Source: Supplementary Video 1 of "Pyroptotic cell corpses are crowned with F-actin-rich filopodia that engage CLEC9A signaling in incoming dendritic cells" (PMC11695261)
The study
The authors activate inflammasomes in cultured macrophages and other cells and use live and fixed imaging to examine cell structure and actin during pyroptosis, a lytic form of programmed cell death, and how dendritic cells respond to the dead cells.

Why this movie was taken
It is part of the first live description of actin in this setting. Primary mouse bone marrow-derived macrophages expressing LifeAct-eGFP (green, labels filamentous actin) were seeded overnight on glass, primed for 4 h with 100 ng/ml E. coli LPS, then given 5 µM nigericin (activates the NLRP3 inflammasome) and 150 nM SYTOX-red together. SYTOX-red (magenta in the caption; strong signal looks white in the frames) is a nucleic acid dye that intact cells exclude, so its signal reports membrane permeability. Single panel, Fast Airyscan confocal, imaged continuously for up to 30 min; 102 frames. The frame interval is not stated, and no clock or scale bar is visible in the first and last frames.

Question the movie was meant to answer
How do F-actin, cell shape and membrane permeability change over time after nigericin?

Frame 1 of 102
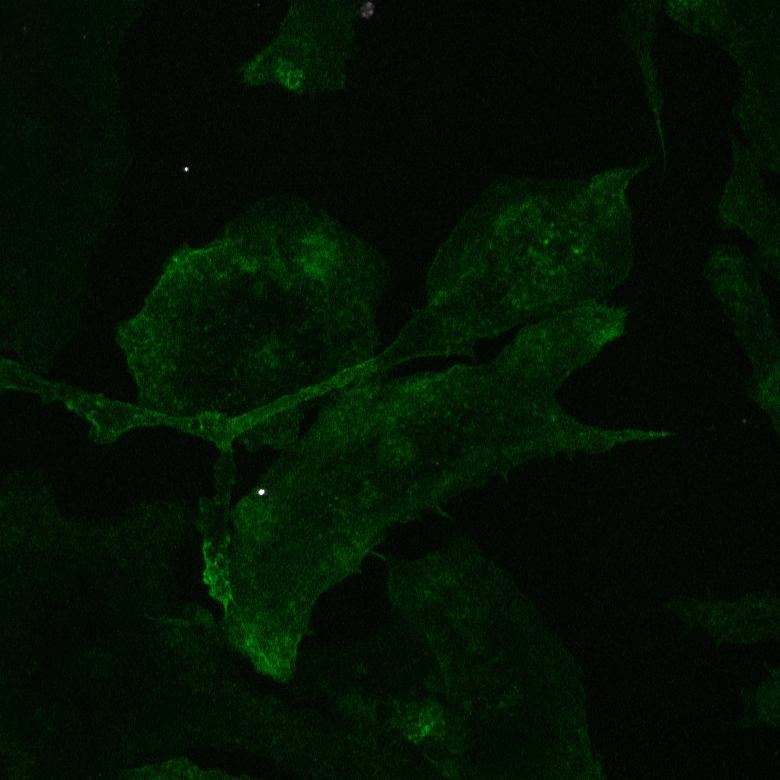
These primary macrophages are adherent, LPS-primed and still intact, at the start of a challenge that may kill them within the half hour of filming. A macrophage holds its shape with a cortex of actin filaments under the membrane, and it uses branched networks and bundles to spread, grip the glass and extend processes. LifeAct-eGFP reports that F-actin here as a fine meshwork across broad, flattened cell bodies, denser at some edges and tips, with small puncta in one cell that could be podosomes or endocytic actin. Long tapered processes and short filopodia or retraction fibres show that adhesion and tension are maintained.

From other work, LPS raises NLRP3 and pro-IL-1β; nigericin then lets potassium leave the cell, NLRP3 and ASC activate caspase-1, and cleaved gasdermin D forms membrane pores. NINJ1 later drives full membrane rupture. The experiment asks how the actin network and cell shape change as that barrier fails.

No nucleus in these cells is stained by SYTOX, so their membranes still exclude the dye. The few tiny bright specks, much smaller than nuclei, are probably debris or stray nucleic acid. Brightness differences between cells probably reflect reporter expression and focal height as well as F-actin content.

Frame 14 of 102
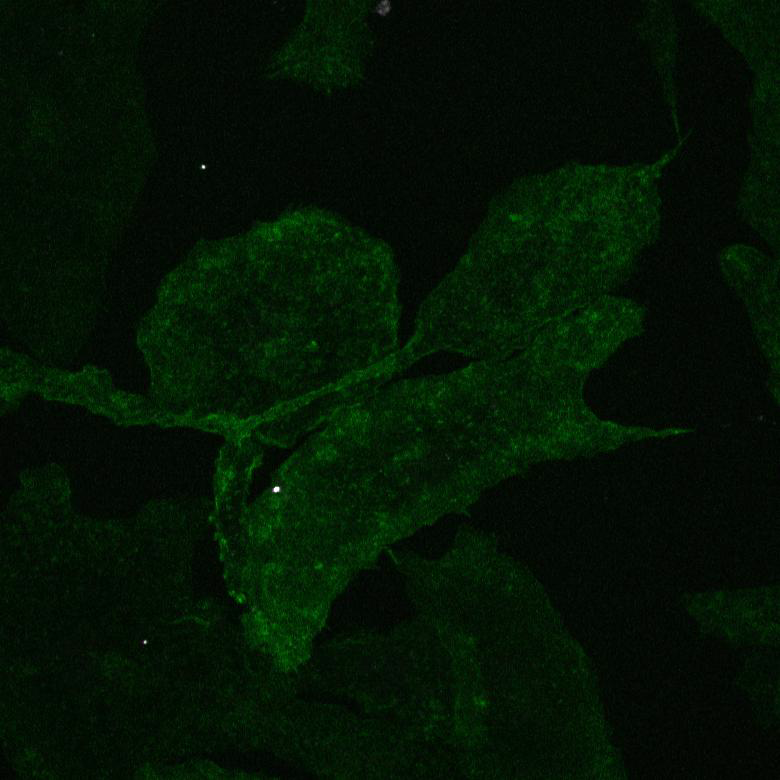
The macrophages are still alive and intact, but they are rearranging their actin before any membrane failure shows: no nucleus has taken up SYTOX. F-actin has become more evenly spread. The dense patches in the round cell, the ring-like cluster in the cell at the upper edge and the puncta in its neighbour fade gradually into a finer, dispersed meshwork, so some podosome-like or ruffle structures have probably disassembled. A small focal shift could contribute, although the cell outlines stay sharp.

The cells also remain motile. The branch descending from the three-way process junction widens and loses its dense actin tip, the round cell's faint outer lamella gives way to a crisper edge, and the upper-right cell extends a thin tip to meet a neighbour's process. Such remodelling needs ATP and an intact cortex. Nigericin-driven potassium loss and inflammasome assembly may already be under way, but neither is reported here, and ordinary macrophage motility could explain these changes.

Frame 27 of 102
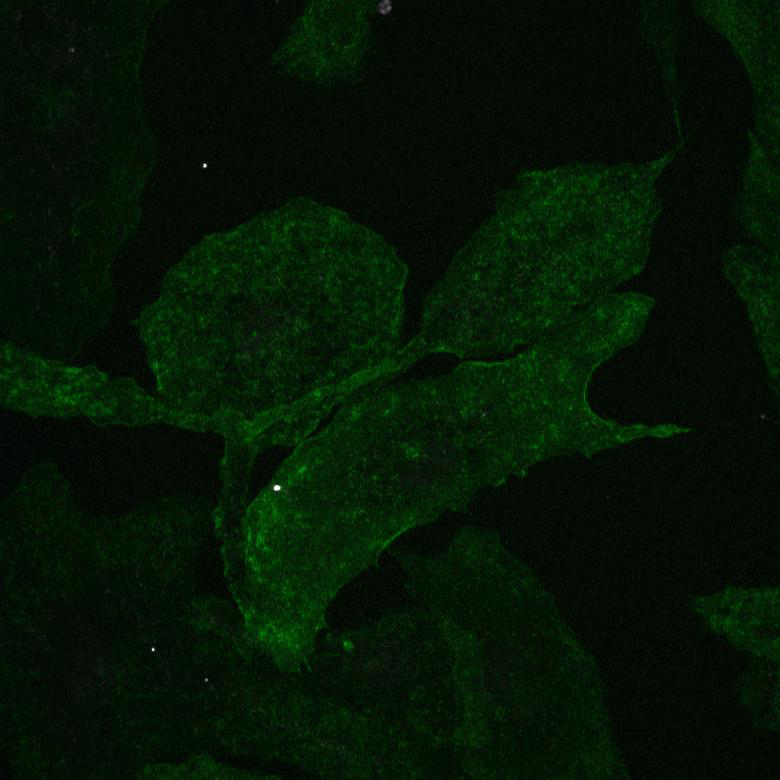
The macrophages still hold their shape and contract, while a trace of SYTOX begins to reach their nuclei. A very faint haze now lies over nuclear areas across the field, most visible in the round cell and far weaker than a stained nucleus. It has crept up slowly since about frame 13 and at a similar pace in most cells, with no sudden step in any one of them. That pattern fits slow dye uptake by intact cells at least as well as small membrane pores, which would probably open at a different moment in each cell.

Actin is still turning over. In the dim far-left cell, F-actin assembles into bright curved ribbons, loops and coils that change shape from frame to frame and vanish within a few frames, most likely ruffles, macropinocytic cups or travelling actin waves. The elongated cell gathers F-actin near its lower end, while thin actin lines now trace its smooth, concave edges, as expected where a cortex under tension spans between adhesions. The process to the left of the junction broadens, and the round cell spreads slightly. No cell balloons or collapses, so the trace of dye comes without gross actin loss.

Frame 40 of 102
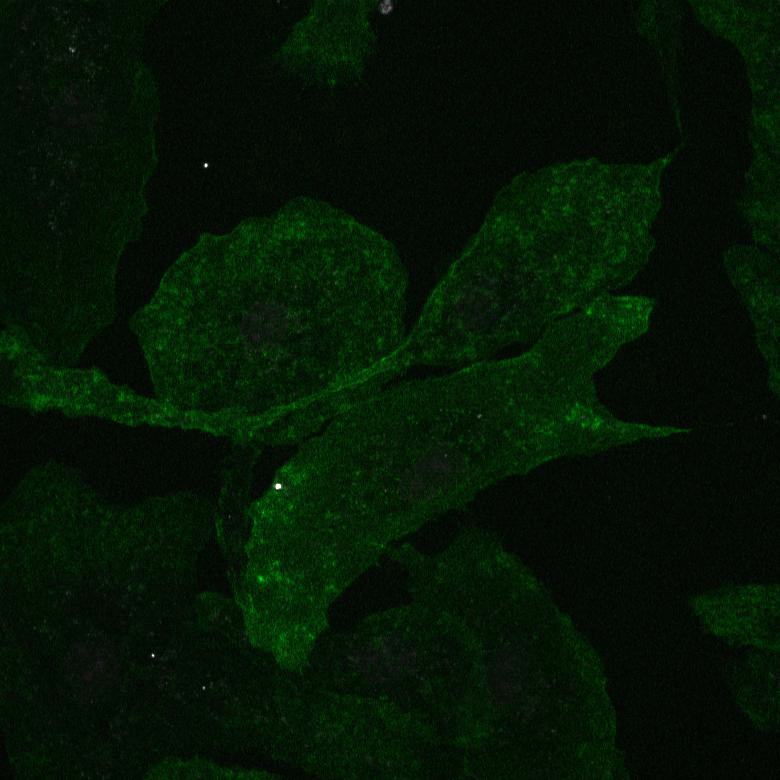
The macrophages now appear to be admitting a little SYTOX while their cortex still works. The haze suspected earlier has strengthened into faint nucleus-shaped patches in the round, upper-right and elongated cells and in the dim cells below, so background noise alone is less likely. It builds gradually in several cells at once and stays far below full nuclear staining. That fits a slow, sublytic leak, perhaps through the first gasdermin D pores, but slow dye uptake by intact cells would also look this synchronous. Faint cytoplasmic SYTOX specks in the far-left cell could be endocytosed dye.

Actin is still assembling and disassembling. The elongated cell thins its F-actin over the nuclear region while keeping dense clusters at its lower end and gaining them near its pointed arm. A short, bright actin rod flashes beside its nucleus and is almost gone a couple of frames later, possibly actin on an endocytic vesicle. The branch below the junction narrows and dims, probably retracting. No cell balloons or detaches.

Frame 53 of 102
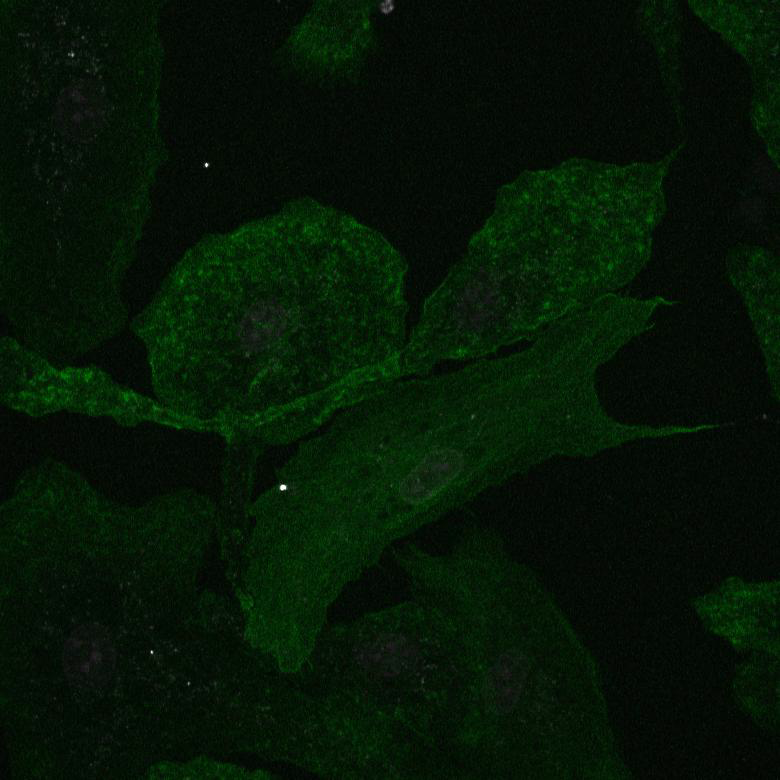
The elongated macrophage abruptly reorganises its actin while its membrane still largely excludes SYTOX. Its clusters persist through frame 44, but most are gone by frame 47, leaving diffuse LifeAct, faint fibres along the cell's axis and then a fine rim around the nucleus. The round and upper-right cells keep their puncta, so a field-wide focus shift is unlikely. In other cells, a calcium rise makes the formin INF2 shift actin from the cortex to perinuclear membranes; calcium entry through early gasdermin D pores could do that here, though calcium is not measured. Its arms sharpen into thin tips around a deeper concave edge, so adhesion and tension persist.

SYTOX strengthens slightly in most visible nuclei, now including the far-left cell's, while cytoplasmic specks multiply there and at lower left. The elongated cell's nucleus shows no sudden jump in SYTOX, so its actin switch precedes gross permeabilisation. A curved actin structure in the upper-right cell vanishes quickly, evidence of continuing assembly and turnover.

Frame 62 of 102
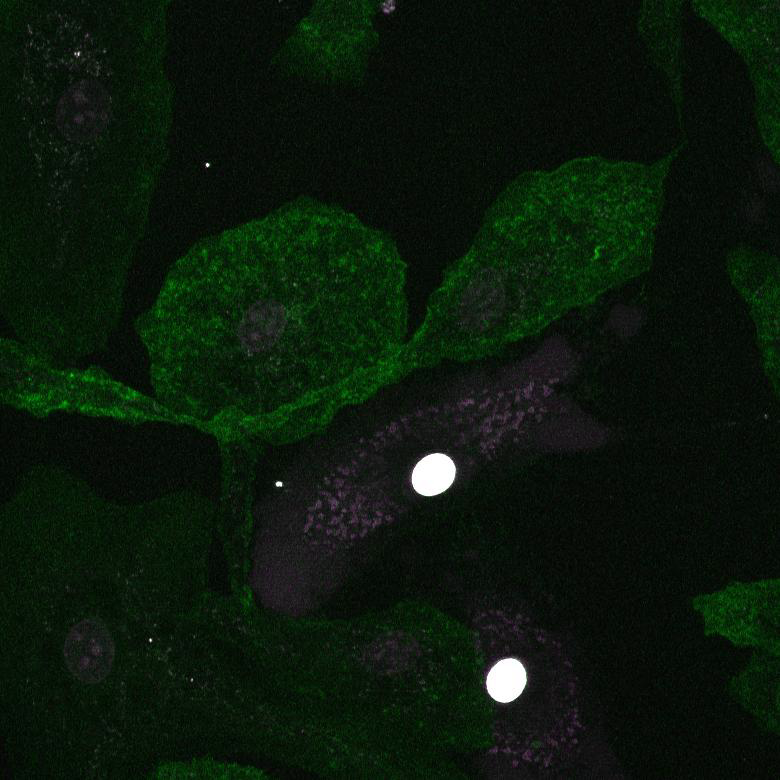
Two macrophages now undergo lytic death, and the elongated cell shows the order. Around frames 55 to 57 its lower end and arms pull back, and a small bleb appears near its upper arm. At the same time its lower flank, which barely moves, sends out thin, straight F-actin fibres. Several reach over glass that was bare just before, so they look like newly assembled filopodia; retraction fibres may account for others. A cell that has lost its actin clusters can therefore still build or bundle filaments at its edge. The study's calcium movies describe filopodial assembly in nigericin-treated macrophages, so these fibres probably belong to the same response.

The nucleus rounds up as SYTOX rises modestly at frame 56, then stains to saturation by 60 to 61. LifeAct fades over the same frames, starting at the periphery, and the fibres dim with it. Shape change and fibre formation begin before full permeabilisation, but the fading coincides with dye entry, so loss of the small reporter through pores or ruptured membrane probably explains much of it.

What remains is a flattened, smooth-ended corpse still on the glass. Its granular cytoplasmic SYTOX probably marks mitochondrial DNA or RNA. The neighbour below follows nearly in step, perhaps by chance.

The round and upper-right cells keep their F-actin despite similar early nuclear haze, so slow dye uptake explains that haze at least as well as gasdermin D leakage.

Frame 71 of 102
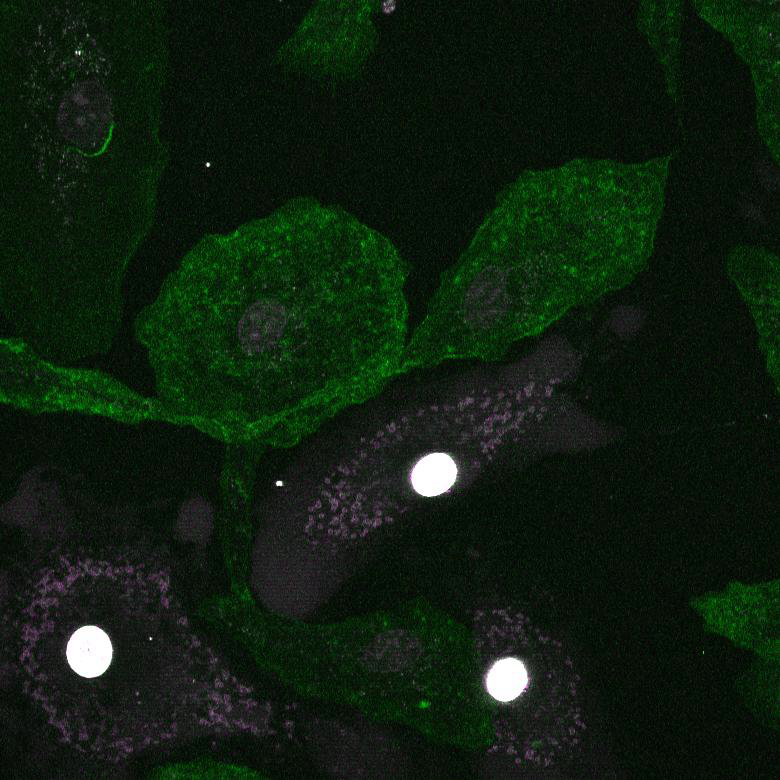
A third macrophage, the dim one at lower left, now dies. Its LifeAct first turns smooth, between about frames 59 and 63, while it keeps its outline and only a faint nuclear haze. Its scattered cytoplasmic SYTOX specks then disappear between frames 64 and 66. If they are endolysosomes that took up dye, they have probably lost their contents or their barrier; in other pyroptotic macrophages lysosomal staining is also lost before the membrane ruptures [PMC6294780]. By frame 67 the margin has broken up and the nucleus has rounded, yet most LifeAct is still inside, chiefly around the nucleus. It drains over frames 68 to 70, together with the jump in nuclear dye to saturation, which is at first brightest in internal bodies, probably nucleoli or chromocentres. Smoothing of the actin therefore precedes permeabilisation, but the loss of LifeAct accompanies it and fits reporter escape.

Bleb-like remnants appear near the former edge, and a ring of new SYTOX granules emerges around the nucleus, again probably mitochondria.

Adjacent survivors keep their F-actin, so lysis is timed cell by cell. The branch below the junction persists. In the far-left cell, short F-actin segments appear at frame 69 and by 71 one has shifted round the nucleus into a bright arc, without a SYTOX jump. That movement fits a travelling actin wave, ruffle or cup better than a fixed shell on the nuclear envelope.

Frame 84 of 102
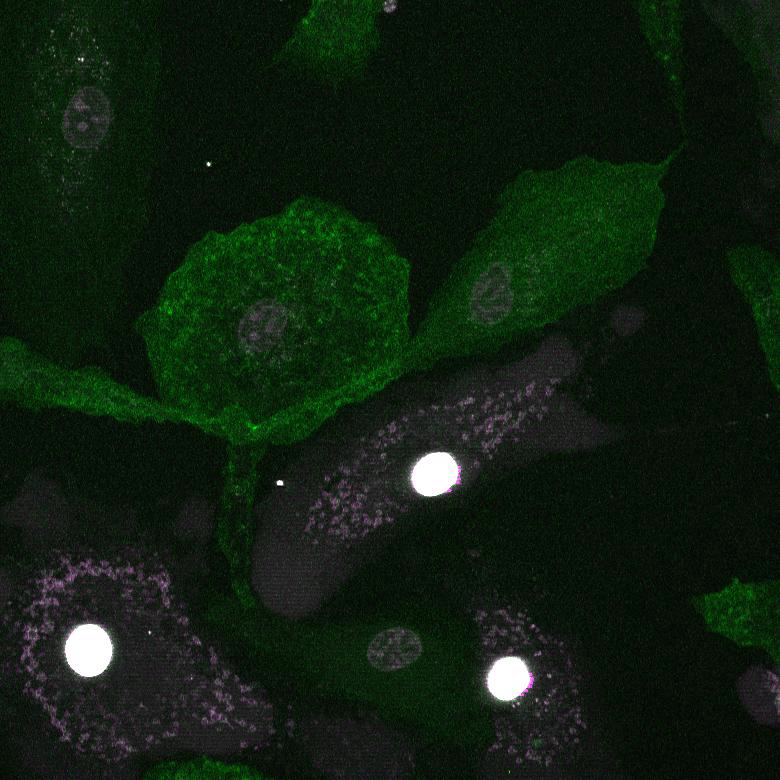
The upper-right macrophage now loses its F-actin organisation before its membrane opens fully. Its puncta and edge fibres persist through frame 80, then give way within about three frames to smooth, diffuse LifeAct, with relatively more around the nucleus, while the cell keeps its outline and its nucleus gains only a little SYTOX. Because the reporter stays inside, leakage cannot explain this change; F-actin has probably disassembled or shifted inward, although swelling could also lift the cytoplasm into focus. The round neighbour stays crisp, which argues against field-wide defocus.

The cell below the branch made the same switch by frame 76. Its cytoplasmic SYTOX specks outlast that switch but are gone by 83, while its nucleus is still far from saturated. It repeats the lower-left cell's order: actin smoothing first, then speck loss. The far-left cell also turns diffuse. Its F-actin arc had moved beyond the nucleus by frame 73 and vanished by 75, as expected of a travelling ruffle or actin wave.

If the earlier deaths are a guide, these cells may be near lysis. At the lower right edge, another cell loses its LifeAct between about frames 72 and 77, leaving a body with SYTOX-positive granules, and the cell in the upper-right corner is fading by frame 84.

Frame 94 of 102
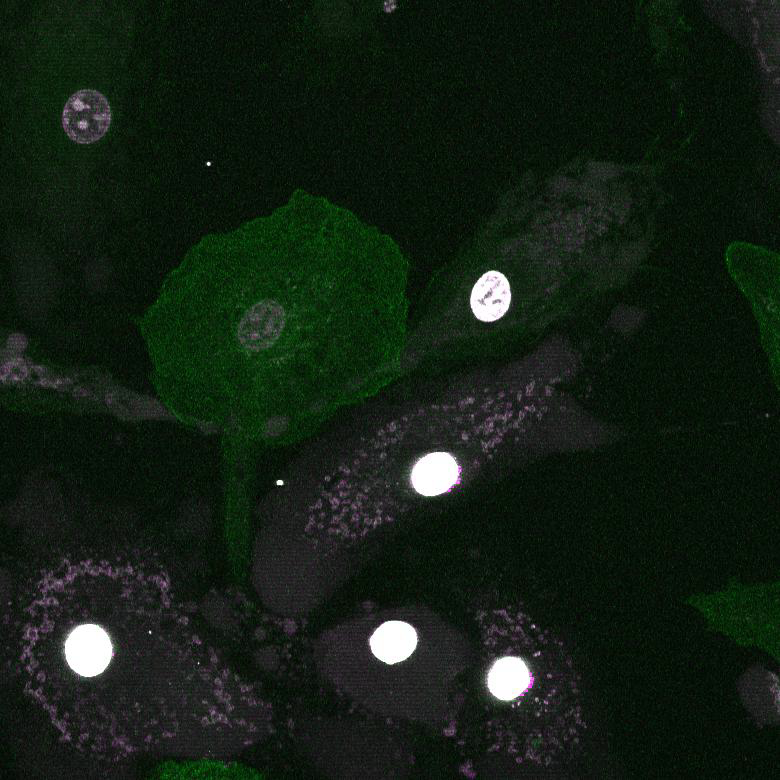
The upper-right macrophage and the cell below the branch now lyse, so the diffuse-actin state did precede rupture in both. The lower cell loses LifeAct and its spread margin as nuclear SYTOX climbs from frame 85 to saturation by about 89, leaving a shrunken body among bleb-like remnants. The upper-right cell loses most of its perinuclear SYTOX specks by about frame 88, then frays at 90 to 91, with thin F-actin fibres standing out from an edge that has moved little; at least one reaches past the former outline, so some are probably filopodia. Its LifeAct drains over frames 91 to 95, in step with nuclear SYTOX, which is nearly saturated by 94, so reporter escape through the failing membrane is the simplest reading of that fade. The left-hand process fails in step, so it is probably part of that cell, passing along the round cell's edge.

The round macrophage forms small F-actin rings around frame 89, then its clusters dissolve into smooth LifeAct while its outline and weak nuclear SYTOX barely change, again separating actin loss from reporter leakage. The branch turns diffuse with it and stays lit, so it probably belongs to this cell.

The far-left cell's SYTOX specks fade through the interval and are almost gone by frame 92, while its nucleus brightens only modestly and its LifeAct, now smooth, has just begun to fall. If those specks are endolysosomes, they may have leaked or ruptured first. The upper-edge cell has lost most of its LifeAct.

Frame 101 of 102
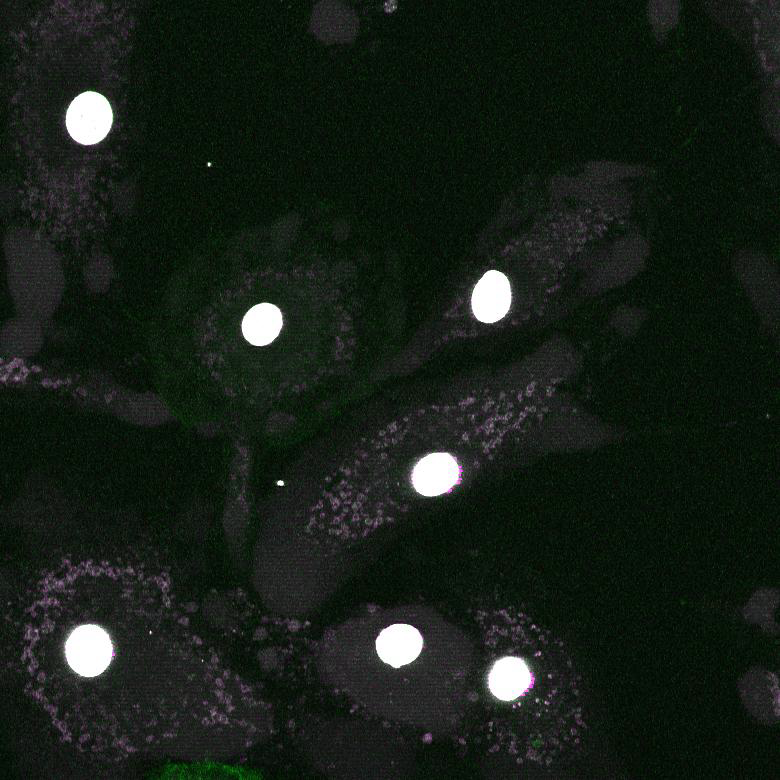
The round macrophage, the last intact cell near the centre of the field, now completes the sequence. Having lost its F-actin clusters, it loses its last perinuclear SYTOX specks by frame 96. At 96 to 97 its cytoplasm becomes patchy, and short fibres and LifeAct-rich edge segments stand out along a boundary that draws in only slightly. They are probably gathered cortex with a mixture of filopodia and retraction fibres. LifeAct is still strong around the nucleus at this point and nuclear SYTOX is rising but well below saturation. Nuclear SYTOX then jumps by frame 99 and saturates by 101, while LifeAct drains away. Actin disorganisation and edge change therefore precede full permeabilisation, with the later fading probably reflecting mostly reporter escape. The branch fails in step, supporting its assignment to this cell.

The far-left nucleus fills more gradually, over about frames 94 to 100, as the rest of its LifeAct drains. New SYTOX granules appear across its cytoplasm and around the round cell's nucleus, probably mitochondrial nucleic acid unmasked by dye entry and distinct from the earlier vanished specks.

The right-edge cells also lose LifeAct, leaving faint bodies. Only the cell at the lower edge keeps F-actin. The corpses stay attached, with smooth bleb-like remnants, so lysis has not removed them from the glass.

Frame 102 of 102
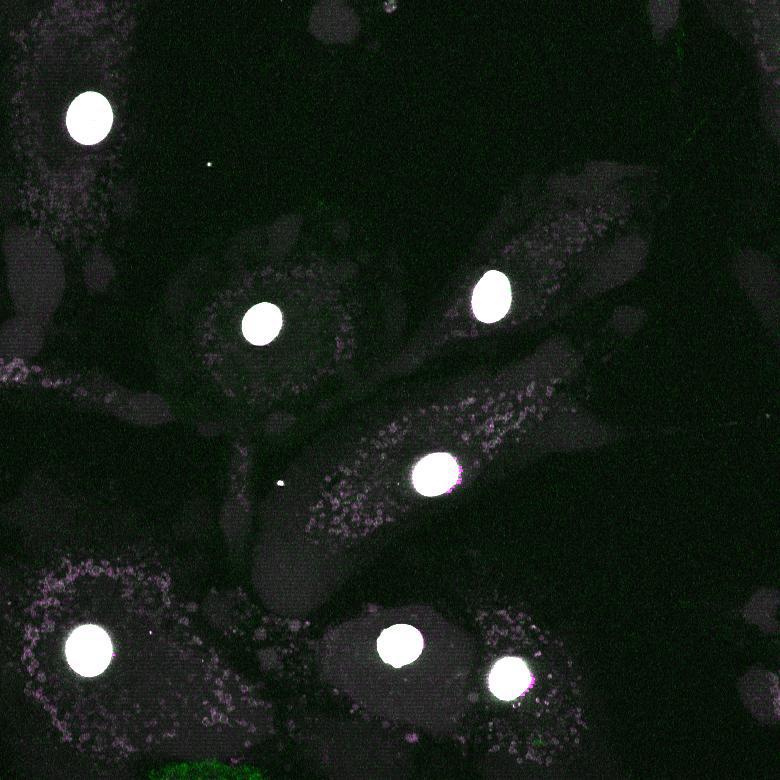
The round macrophage finishes losing its residual LifeAct in this last frame, while its corpse, saturated nucleus and surrounding SYTOX granules stay in place. Because the haze fades without further retraction, the last signal to go is probably reporter escaping through an already open membrane, though any remaining F-actin could also be disassembling. Its smooth bleb-like remnants now stand out as the LifeAct clears.

The other corpses barely change: their nuclei stay condensed and attached, and only one small vesicle near the lower cells shifts, so it is probably loose. The cell at the lower edge still keeps F-actin, which shows that the reporter remains detectable and that death timing varies between cells.

Many SYTOX granules, clearest in the elongated corpse, are small rings. Swollen mitochondria are possible, but nucleoid DNA would more often look punctate, so my mitochondrial nucleic acid reading is less secure; dye at the surface of other swollen organelles would also fit.

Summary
Inflammasome activation is known to make caspase-1 cleave gasdermin D, which forms pores before NINJ1 ruptures the membrane. This movie reports only the consequences: F-actin (LifeAct) and permeability (SYTOX). The frame interval is unknown, so times are frame numbers within a recording of up to 30 min.

Through frame 40 the macrophages stay spread and remodel dense actin patches into a finer meshwork, while faint nuclear SYTOX creeps up in all of them at a similar pace. The elongated cell loses its actin clusters around frames 44–47, sends out thin F-actin fibres at 55–57 and, with a neighbour, has lysed by 61. The lower-left cell follows by 71 and the cell below the branch by 89. The upper-right cell frays at 90–91 and saturates by about 95, and the round and far-left cells by about 101. Death is therefore staggered. By frame 102 corpses remain on the glass with condensed nuclei, SYTOX-positive granules and smooth bleb-like remnants; one lower-edge cell keeps F-actin.

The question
The movie answers this partly. The order is clear in the best-resolved cells: F-actin structures dissolve into diffuse LifeAct, the edge frays and bears thin fibres, with marked retraction in the elongated cell, and then nuclear SYTOX rises to saturation as LifeAct drains in the same few frames. Frames 44–61 (elongated), 80–95 (upper-right) and 89–102 (round) show it best. At frame 94 the round cell has lost its actin clusters but retains the reporter and its outline.

Final darkening cannot be read as complete F-actin loss, because it coincides with dye entry. In the study's PLCδ-PH-GFP movie, SiR-actin still marks edge protrusions after GFP has drained from the cell body, so F-actin can outlast a soluble reporter. Weak early SYTOX need not mean gasdermin D pores, and a small rise in brightness around frames 58–67 also occurs over empty glass. Minutes cannot be assigned, and no control here separates pyroptosis from direct nigericin effects.

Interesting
1. F-actin clusters dissolve while LifeAct is retained, and fibres then extend over previously bare glass, clearest at frames 55–57. Calcium entry could drive both: in other cells a calcium rise strips cortical actin and builds it around the nucleus [PMC5140269], and LifeAct here shifts towards the nucleus in the elongated and upper-right cells. ATP loss or nigericin's ion exchange remain possible. I am confident of the order, not the cause. Calcium and ATP sensors with LifeAct, in wild-type and gasdermin D-deficient cells with or without an NLRP3 inhibitor, would test this.

2. Corpses contain SYTOX-positive granules, many ring-shaped, but the cell below the branch shows few. They could be swollen mitochondria or other organelles that dye reaches after rupture, so cells may differ in organelle damage. The rings are clear; their identity is uncertain. Mitochondrial, TFAM and LAMP1 labels, with DNase or RNase on fixed corpses, would help.

3. Early cytoplasmic SYTOX specks vanish before the nucleus saturates in five cells: lower-left (by frame 66), below the branch (83), upper-right (about 88), far-left (about 92) and round (96). The repetition makes a focus shift unlikely. Endolysosomal leakage is a good candidate, since lysosomal staining is lost before rupture in other pyroptotic macrophages [PMC6294780], but dye moving to the nucleus would look similar. Preloaded fluorescent dextran and galectin-3 imaged with SYTOX would show whether lysosomes leak first.

